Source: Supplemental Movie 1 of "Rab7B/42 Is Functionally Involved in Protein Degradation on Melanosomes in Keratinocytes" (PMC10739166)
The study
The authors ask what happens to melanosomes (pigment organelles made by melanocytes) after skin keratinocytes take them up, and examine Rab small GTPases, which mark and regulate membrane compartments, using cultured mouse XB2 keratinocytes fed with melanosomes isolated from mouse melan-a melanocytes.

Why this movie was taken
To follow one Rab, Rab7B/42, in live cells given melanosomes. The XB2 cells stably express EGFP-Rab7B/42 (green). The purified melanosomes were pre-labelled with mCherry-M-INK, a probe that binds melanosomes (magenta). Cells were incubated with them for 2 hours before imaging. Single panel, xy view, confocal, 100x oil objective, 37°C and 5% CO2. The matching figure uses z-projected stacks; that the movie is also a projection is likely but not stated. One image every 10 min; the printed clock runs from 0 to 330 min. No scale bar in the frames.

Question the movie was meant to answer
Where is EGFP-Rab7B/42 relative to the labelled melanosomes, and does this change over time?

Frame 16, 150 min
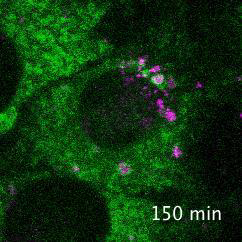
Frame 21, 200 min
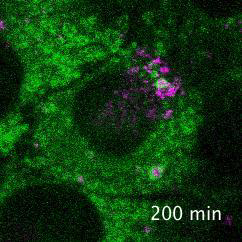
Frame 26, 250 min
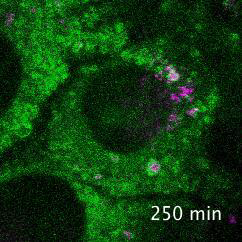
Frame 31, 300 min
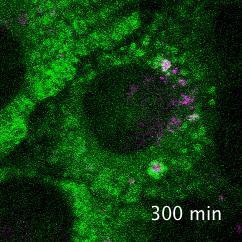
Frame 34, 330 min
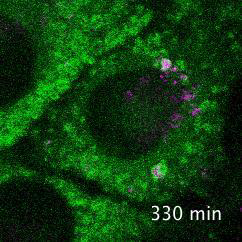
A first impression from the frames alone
A Rab7B/42 shell builds up in lobes on one enclosed melanosome, then shrinks and becomes lopsided while M-INK barely changes. The compartment keeps a ring for hours. Its Rab7B/42 then thickens into two or three lobes (about 280 to 300 min), contracts after 310 min and ends with a bulge at 330 min, next to a notch in the M-INK signal. A build-up followed by loss is not a simple monotonic maturation. Possible explanations are a wave of endosome or lysosome docking and fusion, an enlarged compartment with off-centre pigment, or Rab removal after fusion. No fusion is resolved, and focus movement could change the apparent shell.

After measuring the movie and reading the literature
Rab7B/42 coat on one melanosome becomes lopsided
In one of two trackable pigment granules swallowed by a skin cell, the surrounding coat of the membrane protein Rab7B/42 grew unevenly, peaked at about 300 minutes and slipped back to its level just before the peak, leaving a lopsided coat while the pigment label barely changed.

The deciding test, Rab7B/42 summed through a raw z-stack, cannot be run here. What follows concerns one melanosome in one cell, and the late peak appears in 1 of 2 melanosomes that could be tracked.

This is the object the authors mark with an arrowhead in Fig. 4, shown only to 50 minutes. They report gradual accumulation of Rab7B/42. The later hours are in their movies without description.

The build-up is real. Green signal above the surroundings roughly doubles from 100 or 200 min to 300 min (11.8 to 23.0), while M-INK stays at 12.0 ± 0.7. The peak stays at 300 min for every background choice, but the raw total rises only about 12% from 290 to 300 min, since the surroundings also darken. The excess is in the outer coat: a smaller disc does not show a clear peak at 300 min.

"Shrinking" is too strong. Signal and area return to their 290 min values by 320 to 330 min and do not go below. A fall of similar kind happened in the same object between 100 and 120 min, so a rise and fall is not unique to the end. The 3D rendering also shows a rise and late peak, but in it magenta drops as green rises, which Movie 1 does not show. Its peak and last-frame drop therefore depend partly on which side the bulge faces.

The lopsided end is real: the bulge and the pigment lie on opposite sides at 330 min. The heavy side changes from bottom to upper right over four frames. One moving body, a turning compartment and several separate vesicles all fit. Lobes at 280 to 290 min are visible but fail the asymmetry test.

Uneven, touching Rab7B/42 rings, some with off-centre pigment, are already pictured in fixed cells in Fig. 2. That makes the shape ordinary; only its timing is unreported.

The likeliest cause is Rab7B/42 vesicles lying against or merging with a maturing compartment, about 50%. It is inferred. Vesicles are abundant in these cells, and Rab7A vesicles are known to cluster and fuse round phagosomes in Dictyostelium. A change of plane or neighbours entering the measured disc could account for the peak and fall, about 30%. Fusion and Rab7B/42 removal are not shown. One-minute z-stacks with LAMP1 and dextran on many melanosomes would decide.

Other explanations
1. Change of plane, orientation or neighbouring vesicles entering the disc makes the peak and fall (about 30% as the whole cause; a likely contributor to the fall). For: Movie 1 lacks the magenta cluster of the Fig. 4 projection, so it samples fewer planes (a check against supplied frames); an earlier swing at 100 to 120 min; a darker surround at 300 min; green and magenta trade off in the rendering (r = -0.81). Against: M-INK of the target is flat in Movie 1, though this controls only for large drift; the second melanosome, checked to stay on one object with raw M-INK 18 to 22, has no 300 min peak.
2. Enlarged or turning compartment with off-centre pigment and little change in Rab (about 10%). For: pigment opposite the bulge; off-centre pigment in Fig. 2. Against: raw green also rises.
3. Real Rab7B/42 removal after fusion (about 10%). For: signal declines in both views by 330 min. Against: it only returns to the 290 min level, and the movie stops.
4. Bleaching, display scaling or saturation: rejected. Frame means are steady; saturation in the target is at most 0.3%.

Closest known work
Nearest: PMC10739166 (source, opened): same object, gradual accumulation, and off-centre rings in fixed cells (Fig. 2). Left as new: only the timing, a late brief excess followed by a return to the previous level, in one object.
PMC13143211 (opened): GFP-Rab7A vesicles cluster round Dictyostelium phagosomes and fuse, giving uneven membrane signal. Same: patchy Rab7-family coat. Differs: Rab7A, amoeba, seconds to minutes, fusion evidence.
PMC3972680 (opened): Rab7-GFP phagosomes then LAMP1 compartments in fly blood cells. Differs: fixed time points, bacteria.
PMC7946854 (opened): review of phagosome-lysosome docking and fusion.
PMC10379423 (opened): melanin-transfer review; cites the source for Rab7b.
PMC3335809 (search entry only): Rab20 transiently on macrophage phagosomes.

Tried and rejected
Bleaching, brightness and saturation: no effect. Background choice: peak time unchanged, height changes from 36% (median background, 290 to 300 min about 17.1 to 23.0) to 12% in the raw total. Second melanosome re-tracked by colour overlap and checked by eye: no peak. Third melanosome: tracking failed, no result. 3D rendering as a focus control: supports a rise, but is weakened because green and magenta trade off; true volume integration is impossible. Asymmetry test: fails at 270 to 290 min. A faint second ring below the target at 280 min was seen once and is not claimed as a fusion partner.

